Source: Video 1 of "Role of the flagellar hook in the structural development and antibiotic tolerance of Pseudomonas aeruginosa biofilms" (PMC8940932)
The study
The authors compare wild-type P. aeruginosa MPAO1 with a knockout lacking flgE, the gene for the flagellar hook protein, and examine motility, adhesion, biofilm growth and structure, and response to antibiotics.

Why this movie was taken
It shows the wild type, the reference for a matching movie of the mutant. Bacteria were injected for 1 h into a PDMS-on-glass microfluidic chamber at room temperature; sterile M9 medium with glucose then flowed through at 200 µL/min. No antibiotic is present in this phase. The movie is a single bright-field panel from an inverted microscope, with no fluorescent marker. The printed clock runs from 0 to about 36.3 h, roughly 10 min per frame (calculated from the frame count). Zero is probably the start of the growth phase, after injection, as in the related figure. Scale bar 100 µm. Flow direction and objective are not stated for this movie.

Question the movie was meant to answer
How do adhering wild-type cells occupy the glass surface over time under constant flow, and what form does the biofilm take?

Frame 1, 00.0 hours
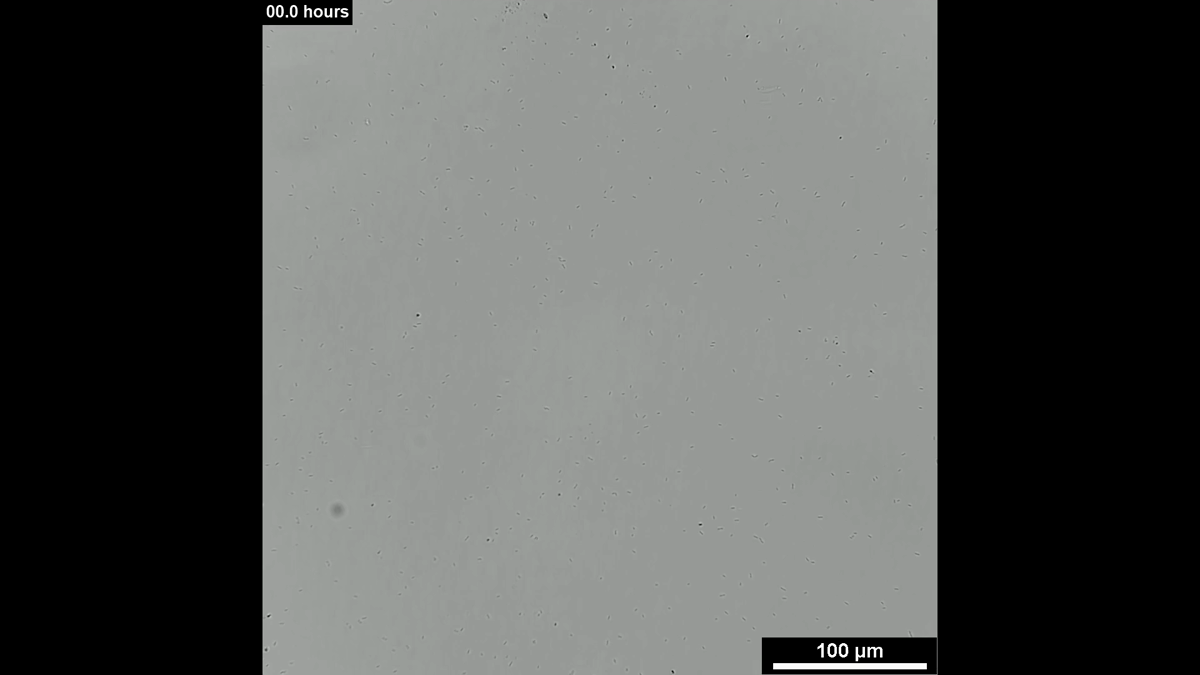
The wild-type P. aeruginosa cells here are founders of a biofilm, individual rods that have settled on glass and must now hold on, divide and spread while medium flows over them. Each cell normally carries one polar flagellum, whose hook, built from FlgE, couples the rotary motor to the filament. In other work, the flagellum brings cells to a surface and helps first contact, type IV pili then let them twitch along it, and rising cyclic-di-GMP favours matrix polysaccharides such as Psl that bind cells to glass and to each other. Flow brings glucose and oxygen and carries away cells that let go, so this movie tests how growth, movement and attachment balance when the hook is intact.

At time zero the population is at the sparse, attached stage. Several hundred rods, each about 2 to 4 µm long, lie mostly singly and many body lengths apart. They point in all directions but show a weak preference for one shared axis, which could be an imprint of the injection flow, although the flow direction is not known. A few sit in end-to-end or side-by-side pairs, possibly recent divisions or chance landings. The few dark dots could be cells standing on one pole or debris. No microcolonies exist yet, and a single frame cannot show which cells are firmly held or moving.

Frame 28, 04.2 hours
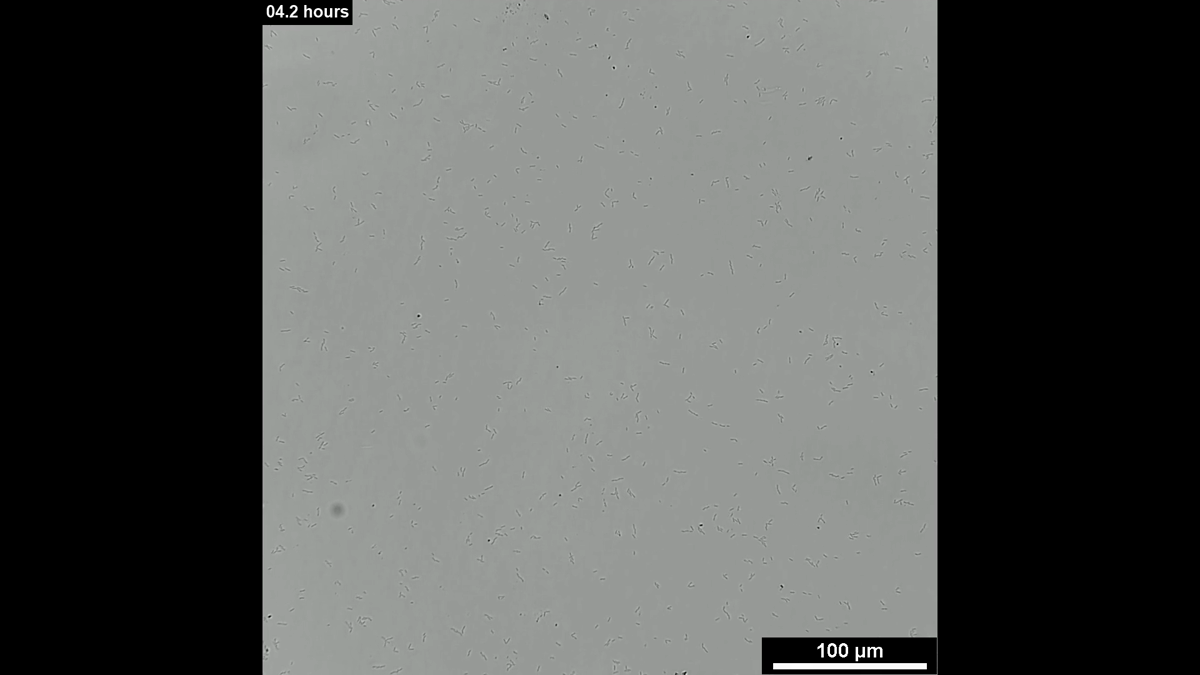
The attached founders are growing and dividing on the glass, and the population is expanding mainly through local families. Over the first hour or so many rods lengthen, pairs become common by about 2 h, and by 4.2 h many sites hold two to four cells in chains, V shapes or side-by-side sets. That fits roughly one to two divisions, with a lag or slow growth at room temperature. The bent chains probably form when sisters still held at the new pole elongate against their anchorage and swing apart.

Many families sit where founders were, so adhesion is holding them against flow; pili and early Psl probably contribute, but neither is visible. Slightly separated relatives suggest some cells slide or twitch, while lone cells may be slow dividers, cells whose sisters left, or arrivals from upstream. Most glass remains bare, and growth is still one cell thick. Several dark dots have neither moved nor grown, which favours debris or inactive cells over upright dividing rods.

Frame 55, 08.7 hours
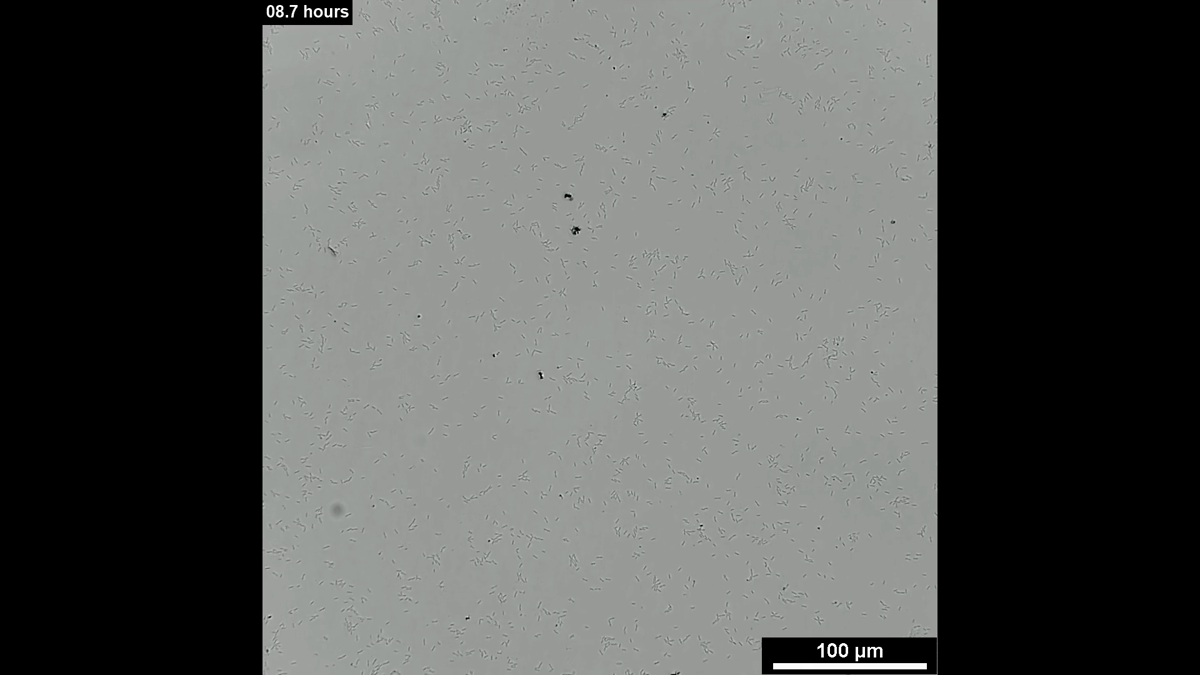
The population is still expanding by division, but daughters now spread across the glass instead of piling up beside their founders. Attached rods roughly double, with families of about six to ten cells forming at founder sites by 6 to 7 h. Several then loosen, and by 8.7 h many short, separate rods occupy the gaps between them. The hold on each site is weakening too: about 94% of rods are still in place ten minutes later at 4.2 h, but only about 82% at 8.7 h. Sisters therefore seem to part after division rather than being held in tight clumps. Surface motility, probably pilus-driven twitching, could do this, but so could sliding under flow or cells detaching and landing again; sampling this sparse cannot separate them. Any cells lost to flow are outnumbered by those gained.

The layer remains one cell thick, with bare glass throughout and at most a faint shared axis, so neither crowding nor matrix-bound microcolonies yet dominate. The large dark clumps arrive one at a time between about 6 and 6.5 h, each appearing fully formed between two views, so they were probably carried in as debris or cell aggregates, not grown from local founders.

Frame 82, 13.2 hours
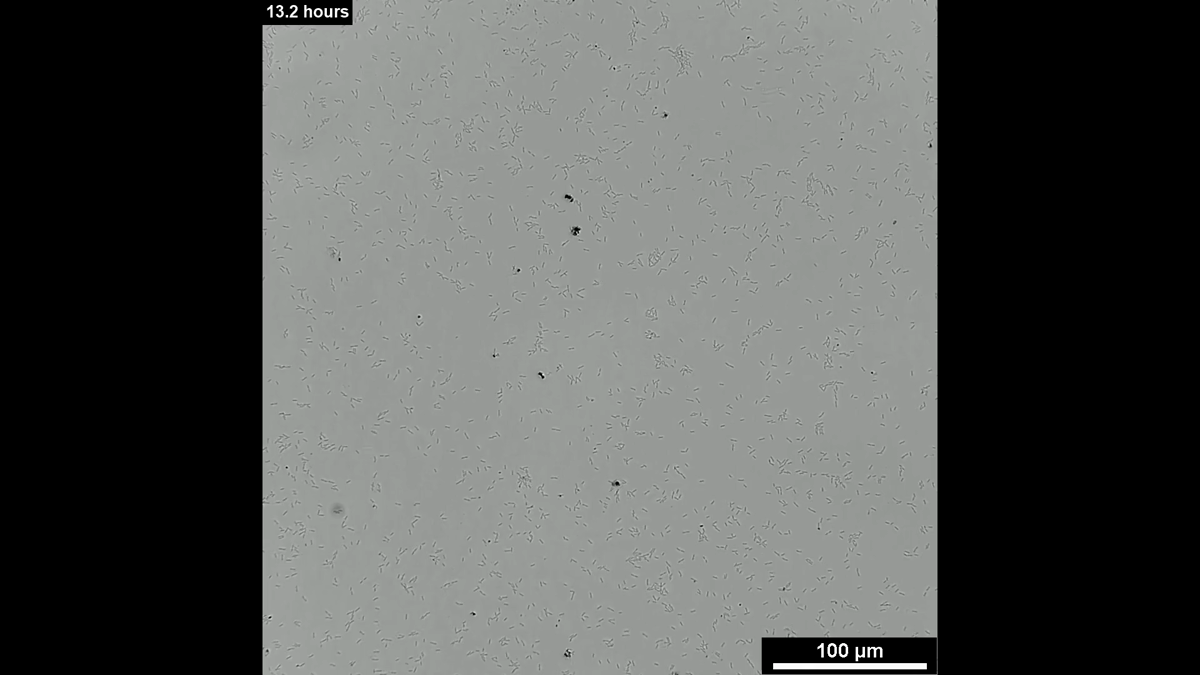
The growth of the surface population stalls, although its members keep changing places. Rod density still creeps up until about 9.7 h, stays nearly flat until about 12.5 h and is just starting to rise again by 13.2 h, for a net gain of only about a fifth since 8.7 h. At the earlier pace it would have doubled again, and with most of the glass still bare, crowding cannot explain the stall.

Short separate rods, pairs and small families still suggest division, so the likeliest balance is new daughters offset by cells leaving into the flow. Turnover fits this: only about four in five rods keep their place for ten minutes and little more than half for an hour, the lowest so far. In other work, division on a surface can give daughters with unequal cyclic-di-GMP, one of them a cell type specialised for dissemination (PMC9075953). Slower growth could contribute, and movement along the glass cannot be told from departure at this sampling.

A few sites hold on to their progeny: one small group tightens into a star-shaped cluster from about 11 to 13 h, and some families already present at 8.7 h are now denser. These may be early microcolonies, perhaps held by pili or matrix, but they remain essentially one cell thick. New dark clumps appear abruptly around 10 h, supporting arrival from upstream.

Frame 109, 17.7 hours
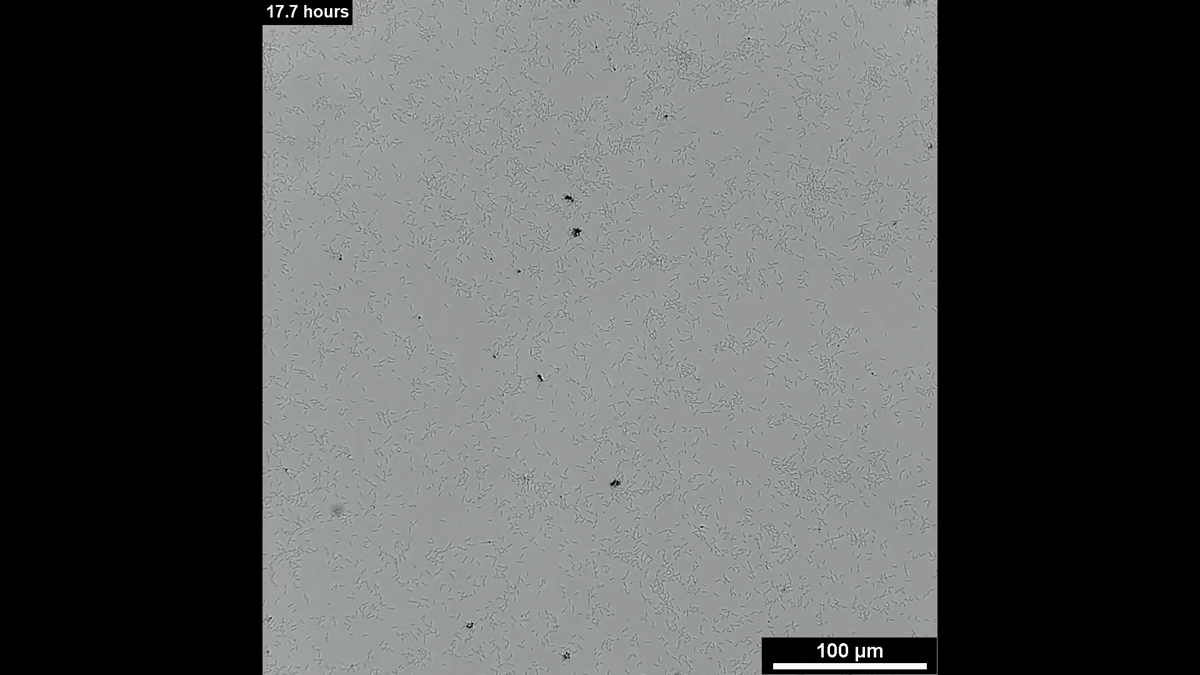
The surface population is growing again: cells now gain ground on the glass faster than flow removes them. The climb, just under way at 13.2 h, adds about a third by 15 h and brings density to roughly twice the 13.2 h level by 17.7 h, a net doubling time of about four hours. The earlier plateau was therefore a pause, not a steady state. More daughters probably stay attached after division, though the share of rods that keep their place for ten minutes rises only slightly, so faster growth or more cells landing from upstream could also contribute.

Retention by families fits best where growth is strongest. Several clusters visible at 13.2 h persist in place and widen into loose, open patches of tens of rods, instead of dispersing completely. Rising cyclic-di-GMP and Psl secretion could favour this, but neither is visible. Many single, short rods also fill the spaces between patches, so spreading continues alongside local growth.

The patches remain essentially one cell thick with irregular edges, and most of the glass between them is still bare. The wild type is thus expanding sideways, without visible towers.

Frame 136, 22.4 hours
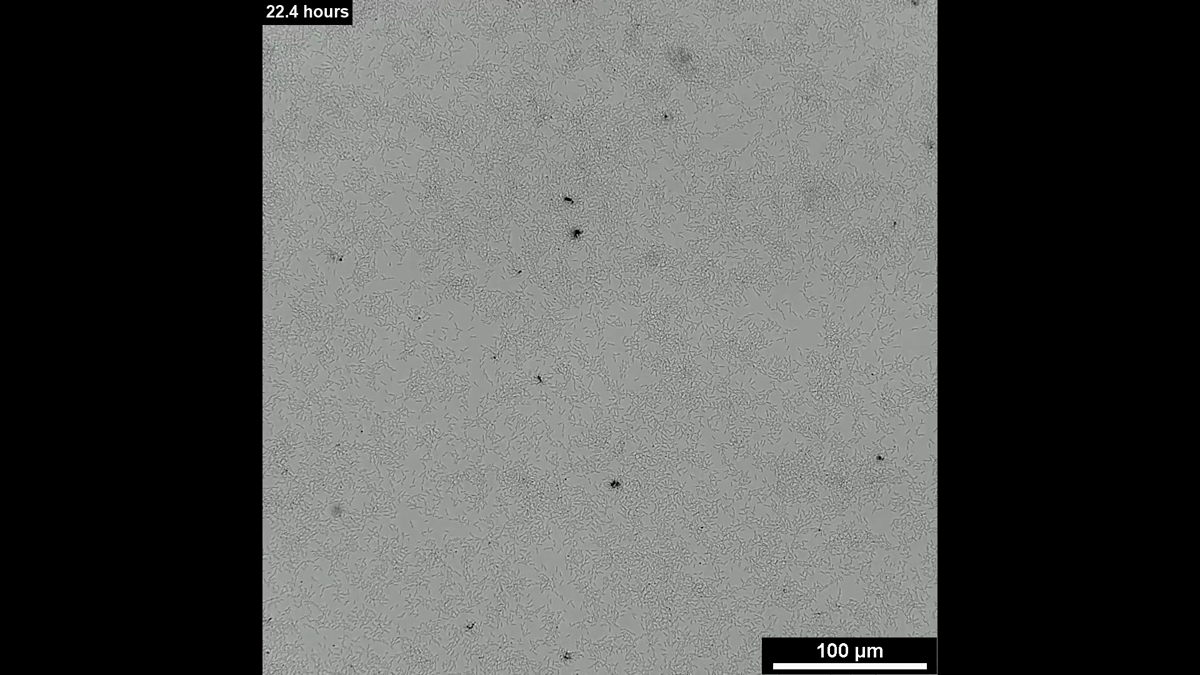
The wild-type population is closing over the glass: loose patches have grown into one another, leaving a nearly continuous but uneven carpet by 22.4 h. Density rises throughout the interval, to about two to two and a half times the 17.7 h level, so gains now far exceed losses to flow. That is a net doubling in roughly three and a half to four hours, much as before the carpet began to close. Landing cells may add to this, but widening patches point mainly to local growth and retention. Separate rods also fill the gaps, so dispersal along the surface continues, and neighbours show no common alignment.

The oldest, densest families are probably starting to grow upward. Several clusters distinct at 17.7 h have become darker, blurred spots while nearby rods stay sharp, as expected if cells overlap or rise out of the focal plane. The strongest goes from about 5% to 13% darker than its surroundings. Crowded daughters held by matrix or pili could be pushed off the glass this way, though one focal plane gives no height. Such mounds remain small and few; most of the carpet still looks one cell thick.

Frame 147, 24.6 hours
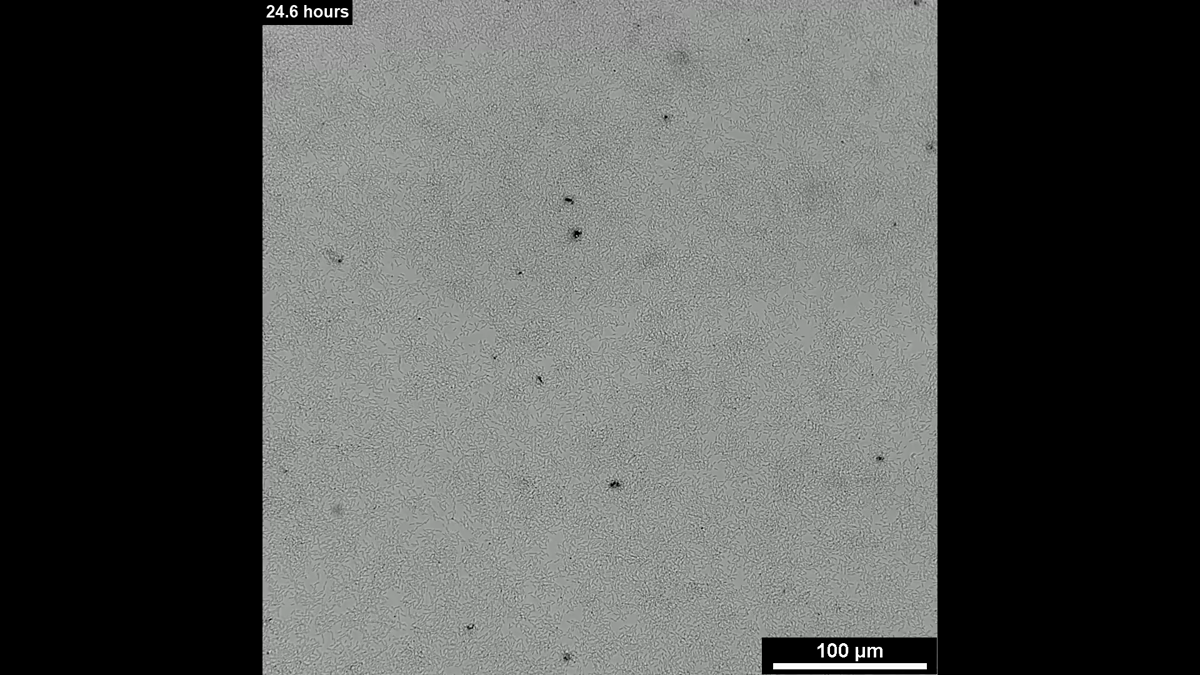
The wild-type cells are filling the remaining bare glass, turning the patchy carpet into a nearly confluent, more even layer. Gaps shrink steadily over these two hours, leaving only small openings by 24.6 h. Separate rods appear inside the gaps while the surrounding edges close in, so both division at the margins and movement or landing of cells probably contribute. Single rods cannot be tracked well enough to tell how much each adds.

Open areas gain cells more visibly than dense patches do, and several former clusters now blend into their surroundings. Daughters probably spread from crowded families into free space, where pilus-driven twitching could help, although cells could also be lost from crowded sites.

The blurred mounds have not clearly enlarged or darkened, and some stand out less. This weakens my earlier suggestion of upward growth: some may be modest overlaps of cells or out-of-focus material. Sideways filling still dominates, with neighbours packed closely but in mixed orientations.

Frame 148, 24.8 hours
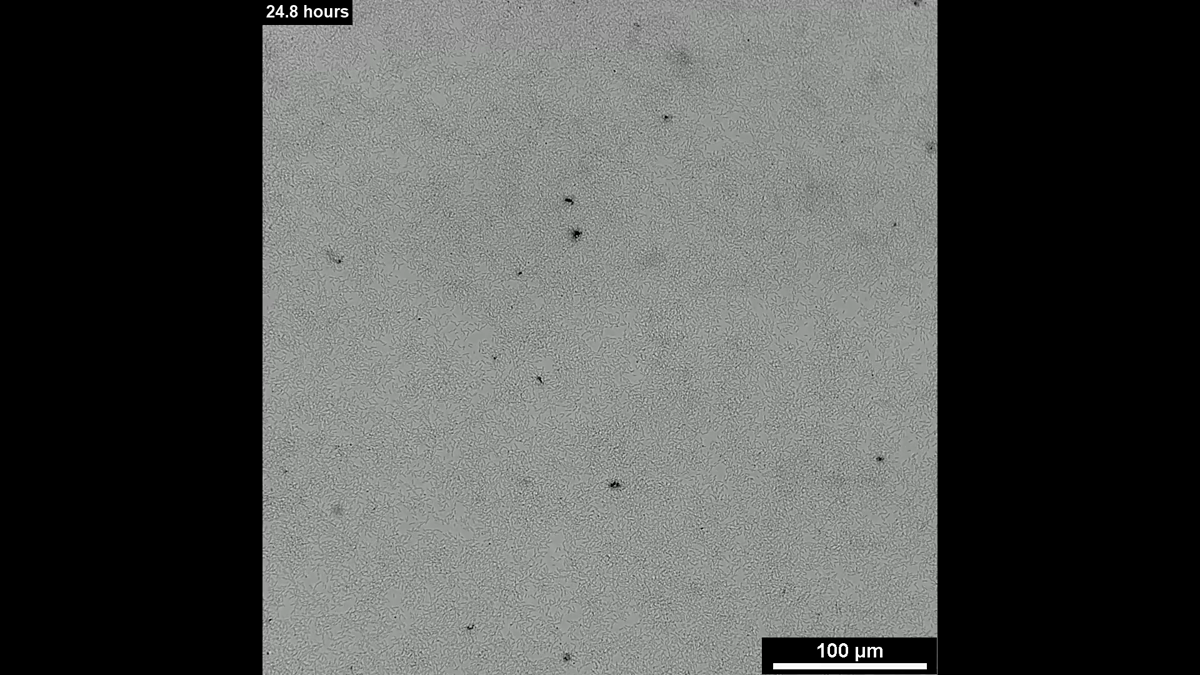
The carpet keeps its broad pattern over these roughly ten minutes while its individual cells keep shifting. The larger openings hold their positions and dense regions stay dense, so the population as a whole holds its ground against flow. The fine arrangement of rods does not: it resembles the previous view only partly, far less than in the first hours, when nearly every attached rod was still in place ten minutes later.

At the edges of openings this restlessness is plain. In the largest gap the empty centre remains, but rods around and below it sit in a different arrangement, with a few where glass was clear before. The thinnest regions gain roughly a tenth in cell density and the strictly bare area shrinks, so openings are still losing ground. Ten minutes is probably well short of a division cycle at room temperature in minimal medium, so division alone is unlikely to explain the reshuffling. Twitching, sliding or landing from the flow fits better, though individual rods still cannot be matched confidently.

The blurred spots persist without clear growth, so this interval gives no new sign of mounds.

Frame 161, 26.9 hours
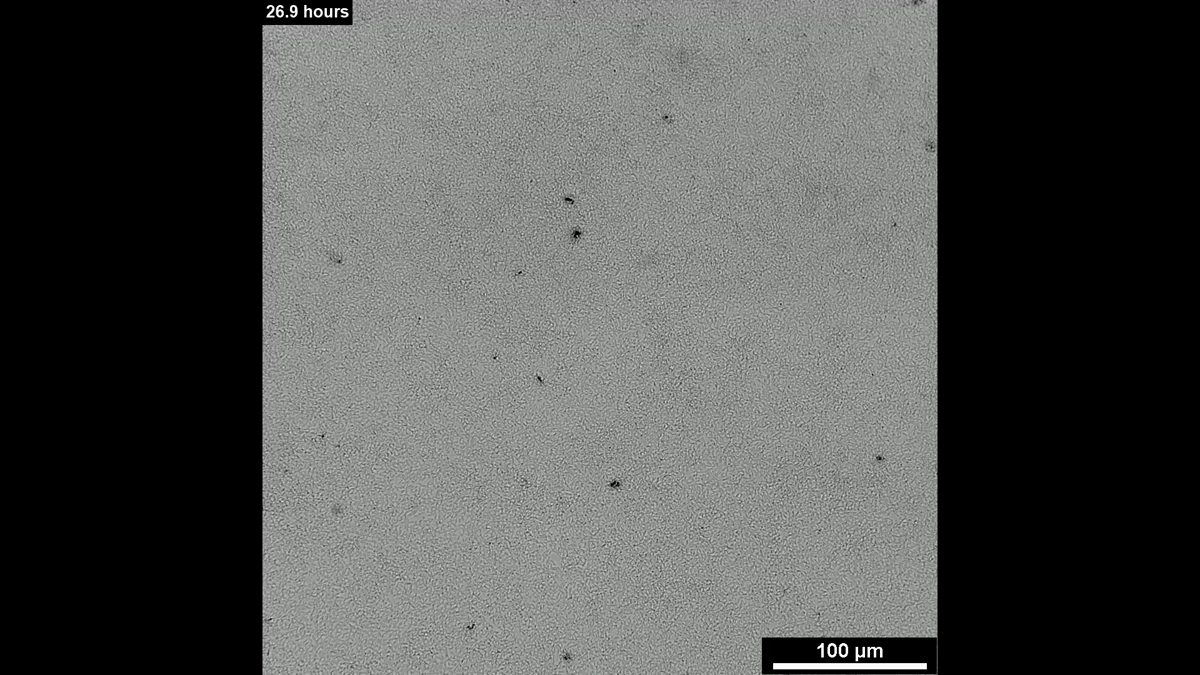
The wild-type cells have closed the carpet: by about 25.9 h rods occupy nearly all the glass, and over the following hour the layer only evens out. The largest thin areas, tens of micrometres wide, are still clear at 25.1 h, shrink by 25.4 h and are almost full half an hour later. In these areas cell density climbs at a pace that would double it in less than two hours, whereas the whole population earlier took about three and a half. Division by the few rods inside these gaps probably could not fill them this fast. Cells pushed, twitching or sliding in from crowded edges fit better, with landing from flow also possible.

Neighbours remain packed in mixed orientations. With little free glass left, new daughters must probably wedge in, tilt or stack, or leave in the flow. A start of stacking is likely: light passing through the whole layer falls by a further 2% or so, although the covered area barely rises after 25.9 h. The gain is spread across the sheet; the blurred spots have not grown, and no towers are visible.

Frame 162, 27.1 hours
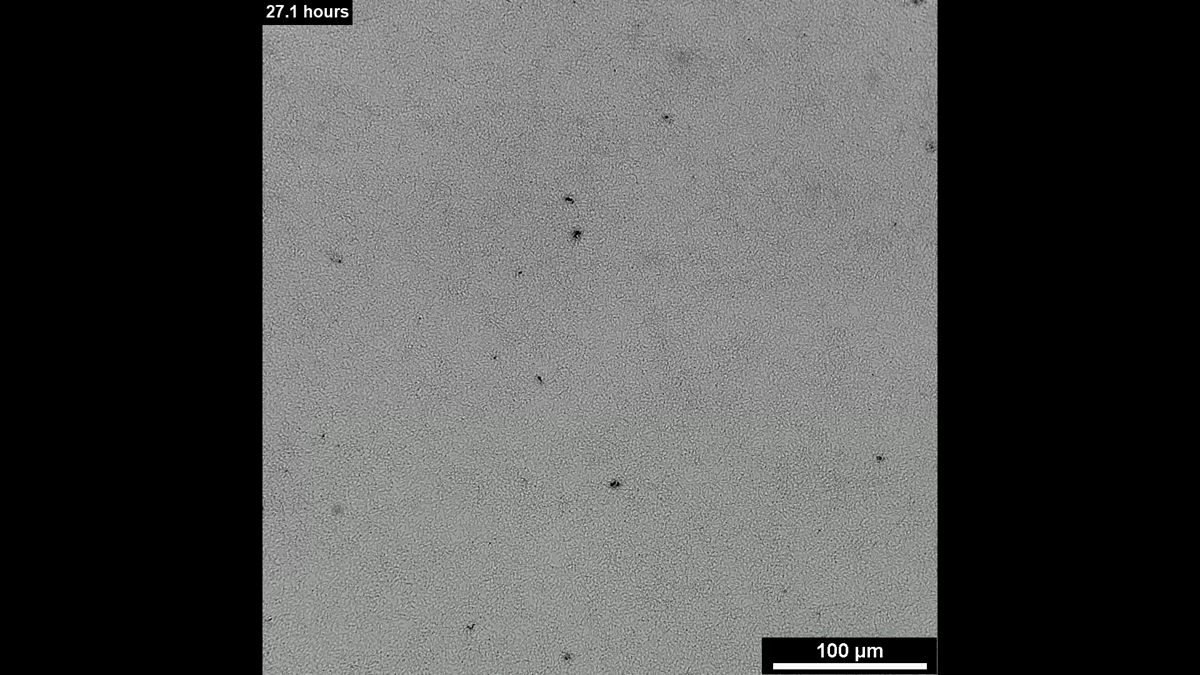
The confluent layer of wild-type cells holds steady over these roughly ten minutes, with no clear net gain or loss of cells. Its small remaining openings, only several micrometres across, do not hold still: some that were clear at 26.9 h have filled, and at least one has opened where rods lay before. Closure is thus complete at the scale of the sheet but still leaky at the scale of a few cells.

This opening and closing fits rods that shift, leave or settle within minutes, which is faster than division alone would allow. The fine arrangement of the rest of the layer also matches the previous view only partly, so cells are still moving or being exchanged within a sheet of constant cover. The changes are too small and too balanced to count as dispersal.

The dark clumps and blurred spots keep their positions and sizes, giving no new evidence of mounds. Cells could be exchanging with the flow in equal numbers, since individual rods cannot be followed in so dense a layer.

